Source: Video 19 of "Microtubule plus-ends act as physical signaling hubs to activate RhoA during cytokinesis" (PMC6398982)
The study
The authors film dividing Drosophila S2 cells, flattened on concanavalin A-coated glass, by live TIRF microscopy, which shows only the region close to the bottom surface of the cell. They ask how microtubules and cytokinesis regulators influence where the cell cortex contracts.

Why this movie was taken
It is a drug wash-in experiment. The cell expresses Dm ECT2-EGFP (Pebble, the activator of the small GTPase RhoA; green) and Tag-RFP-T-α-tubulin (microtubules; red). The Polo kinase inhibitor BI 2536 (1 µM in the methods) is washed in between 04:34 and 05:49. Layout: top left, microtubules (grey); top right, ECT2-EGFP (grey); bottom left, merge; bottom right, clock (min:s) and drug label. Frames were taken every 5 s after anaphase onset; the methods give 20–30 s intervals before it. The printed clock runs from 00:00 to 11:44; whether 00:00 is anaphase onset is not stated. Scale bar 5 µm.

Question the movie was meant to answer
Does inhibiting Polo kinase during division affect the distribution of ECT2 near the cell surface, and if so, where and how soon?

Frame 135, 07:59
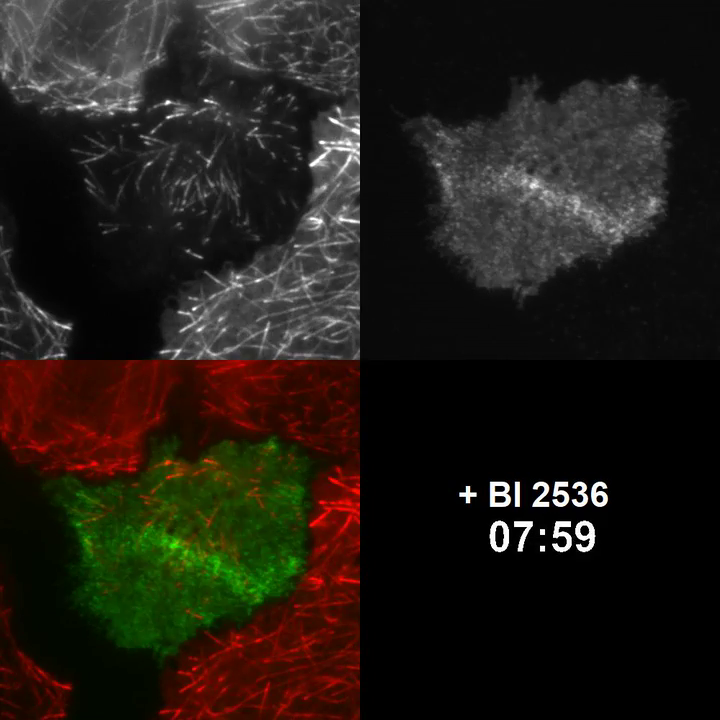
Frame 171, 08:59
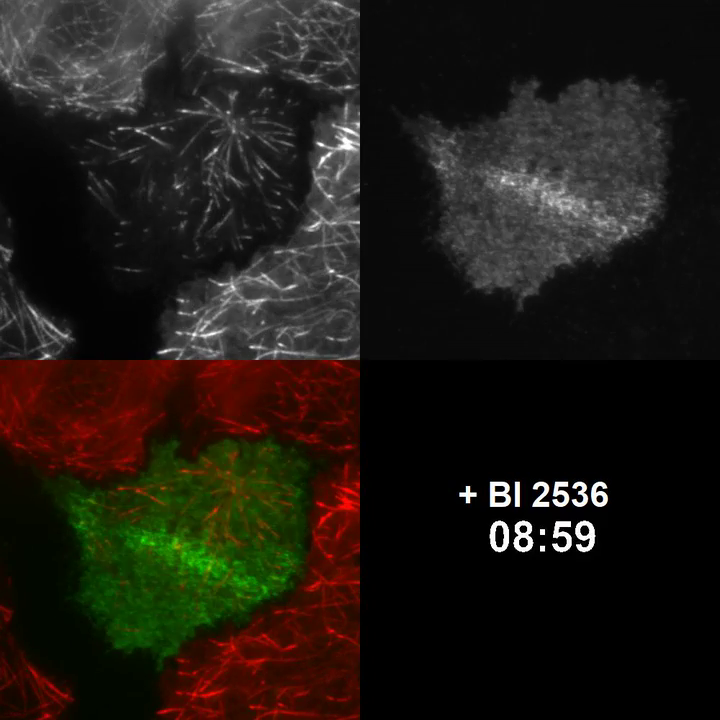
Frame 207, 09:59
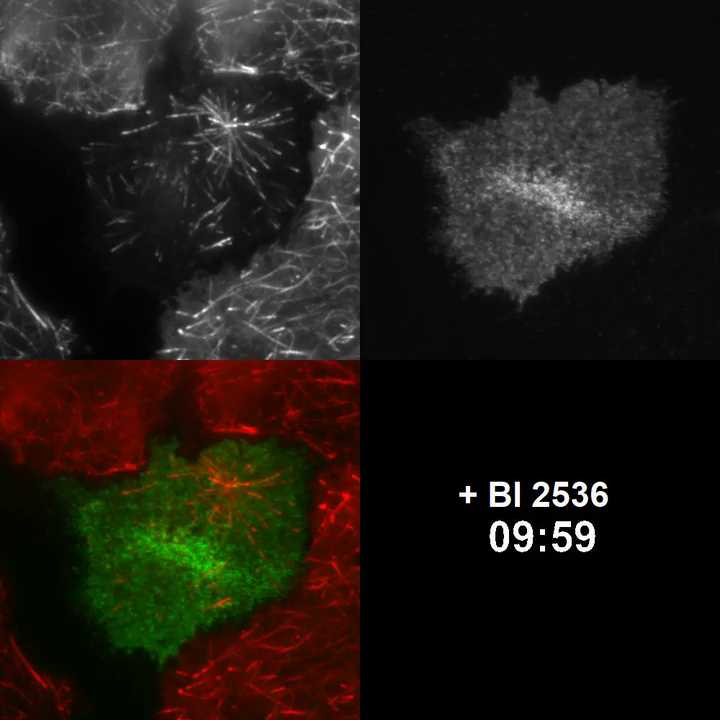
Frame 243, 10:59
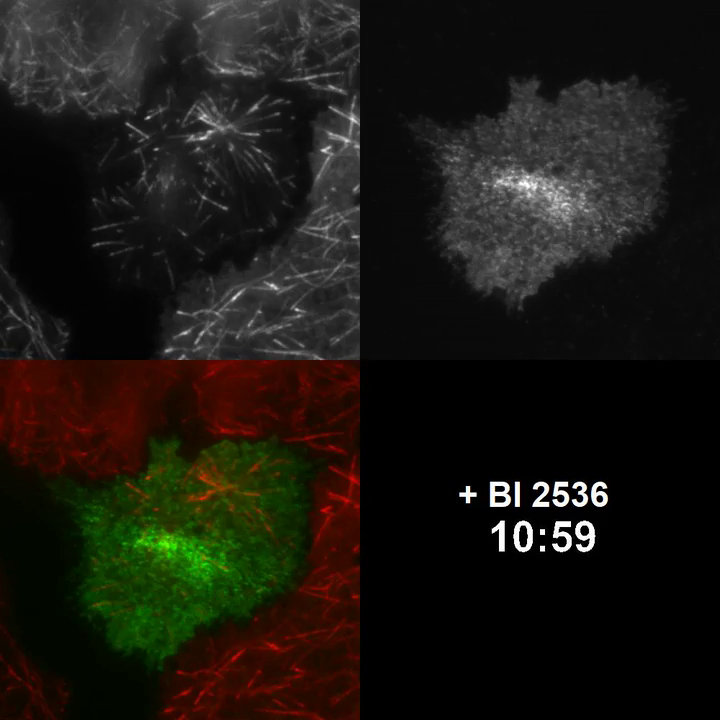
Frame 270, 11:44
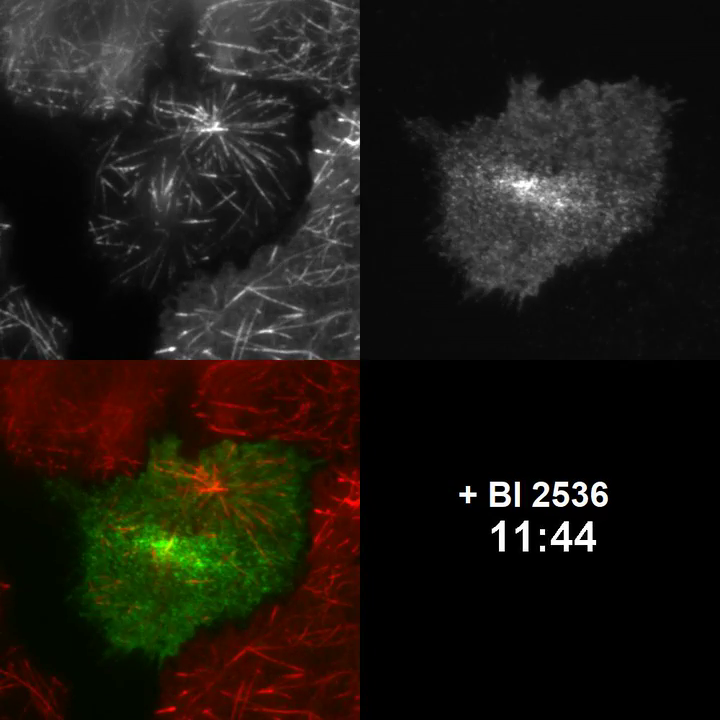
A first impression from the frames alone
The brightest late ECT2 coincides with microtubule bundles emerging at the bottom surface. Seen: from about 10:39 ECT2 condenses into a compact patch. A tubulin haze lies at the same place and resolves by 11:29 into short bundles oriented roughly toward the upper aster. ECT2 stays bright at 10:59-11:14 while tubulin dims in this cell and its neighbours, so the two channels do not simply rise together. Neighbouring microtubules give no ECT2 signal, which argues against bleed-through. Inference: a Polo-inhibitor-resistant ECT2 pool may be bound to midzone bundles approaching the membrane, so it may not be truly cortical. Patch growth could then reflect the spindle descending into the TIRF layer.

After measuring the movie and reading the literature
Late ECT2 hotspot forms over emerging spindle bundles
In the one dividing fly cell shown after a Polo kinase blocker was added, the protein that switches on the cell-cutting machinery did not vanish from the cell's middle, but grew brightest at a spot where spindle fibres were coming close to the glass.

What cannot be tested comes first: no ECT2 z-stack, no microtubule removal and no Polo-activity readout exist for this cell, and it is 1 of 1 inhibited ECT2 cells available (three more of the paper's four are not shown). Cause and axial position are therefore inference.

What is seen is solid. The cell keeps its equatorial ECT2 after wash-in. A band shortens along the equator, then a hotspot grows where spindle microtubules approach the glass. The patch rises from 1.89 to 2.74 times the cell level while flicker-corrected haze doubles; onsets lie about 25 s apart. The two gain maps peak 4 pixels apart, and in single images the peaks stay 2-5 pixels apart from frame 221. The larger earlier distances are partly a search-edge effect and are not used. Bleed-through is excluded.

One of the reader's supports fails: the late tubulin dimming is red flicker across the whole field (haze vs neighbour 0.88, vs ECT2 0.09).

The inference is partly supported. Spindle bundles settling toward the membrane explain the late increment, and the paper places ECT2 on midzone microtubules and nearby cortex in untreated cells (Fig 2A). Yet 40 of the final 91 excess units preceded the haze, the band was bright over almost no haze elsewhere, texture grew with the mean, and fine texture matched bundles beyond 2 SD in only 1 of 8 images. The untreated cell of Video 6 is mixed: along-band correlation is 0.36-0.65 in its last four time points but near zero or negative in some before, and its brightest ECT2 lies on strong haze in only 3 of 11. The band is thus probably mostly membrane-proximal, with only the late gain possibly on bundles.

In other inhibited cells MKLP1 stays on equatorial or midzone lines (Videos 13 and 18). In Video 17 bundles come into view without Rhotekin gain, though its ratio was already falling before drug.

The paper reports for Video 19 only loss from microtubule-tip contacts, and no figure was found to show this experiment. The nearest known result is in HeLa, where 2% of BI-2536 cells localise ECT2 while centralspindlin stays. What is new is retention in one fly cell, with a late peak over bundles. Incomplete inhibition or long-lived phosphorylation explains it equally well, so I lower true differential Polo dependence to 0.2.

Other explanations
(a) The whole late gain is axial: the spindle descends with its ECT2, no new recruitment. About 25%. For: haze and ECT2 rise together; bundles also emerge in Videos 17 and 13. Against: ECT2 starts no later than haze and its texture scales with the mean. Needs z-stacks; not excluded.
(b) The membrane band focuses by itself, and bundles lie there only because both mark the equator. About 17%. For: most shortening came before the haze rise; loss on the right (67k) offsets much of the gain (94k); Video 6's ECT2 maximum is usually off the haze. Against: the gain peaks within 4 px of the haze gain.
(c) Artefact: bleed-through, drift, saturation, scaling, repeated frames. Under 3%. A constant merge offset of a few px cannot be excluded.
On 'Polo-inhibitor-resistant': (d) incomplete inhibition or long-lived phosphorylation of RacGAP50C explains retention as well. The fall of Rhotekin in Video 17 is no proof of drug action here: it is another cell, and the ratio was already falling before drug (1.53 to 1.34, then to 1.10).

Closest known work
Nearest, opened: PMC1853238, HeLa with Plk1 inhibitor: centralspindlin stays, but ECT2 localises in only 2% of BI-2536 cells. Same: anchor persists. Differs: fixed human cells, 30 min of drug; here, in one fly cell, ECT2 remains for about 6 min of drug. What is left as new: that one-cell retention and its late peak over emerging bundles.
PMC6398982 (source, opened): midzone and cortex ECT2 without drug; with drug only CS-TIP loss discussed.
PMC2680334 (opened): BI-2536 disrupts Ect2-BRCT on the central spindle in 98% of HeLa anaphase cells.
PMC2680336 (opened): acute Plk1 inhibition blocks Ect2 recruitment.
PMC5177604 (opened): midzone and membrane ECT2 separable in human cells; enrichment needs PLK1.
PMC3325936 (opened): anillin-Ect2 links central spindle MTs to the cortex, HeLa.
PMC10238489 (opened): Pbl-A at midzone and furrow in fly neuroblasts; no BI 2536 test in the passages read.
PMC1894651 (abstract opening only): Polo midzone recruitment by Feo/Klp3A.

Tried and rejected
Tubulin dip as proof of uncoupling: rejected, field-wide red flicker. Bleed-through: rejected. 'Convergence' of peaks: withdrawn as proof, early haze peaks lie on the search edge. Fine texture match to bundles: inconclusive, 1 of 8 images. Shift-controlled gain-map correlation: one distant shift equals it. Automatic scale bar: picked up the Merge label. First Video 17 ratio (3.37): mask failure. Video 17 Rhotekin as proof of drug action: weakened, decline began before drug. Video 18 has no tubulin, so it shows MKLP1 only.

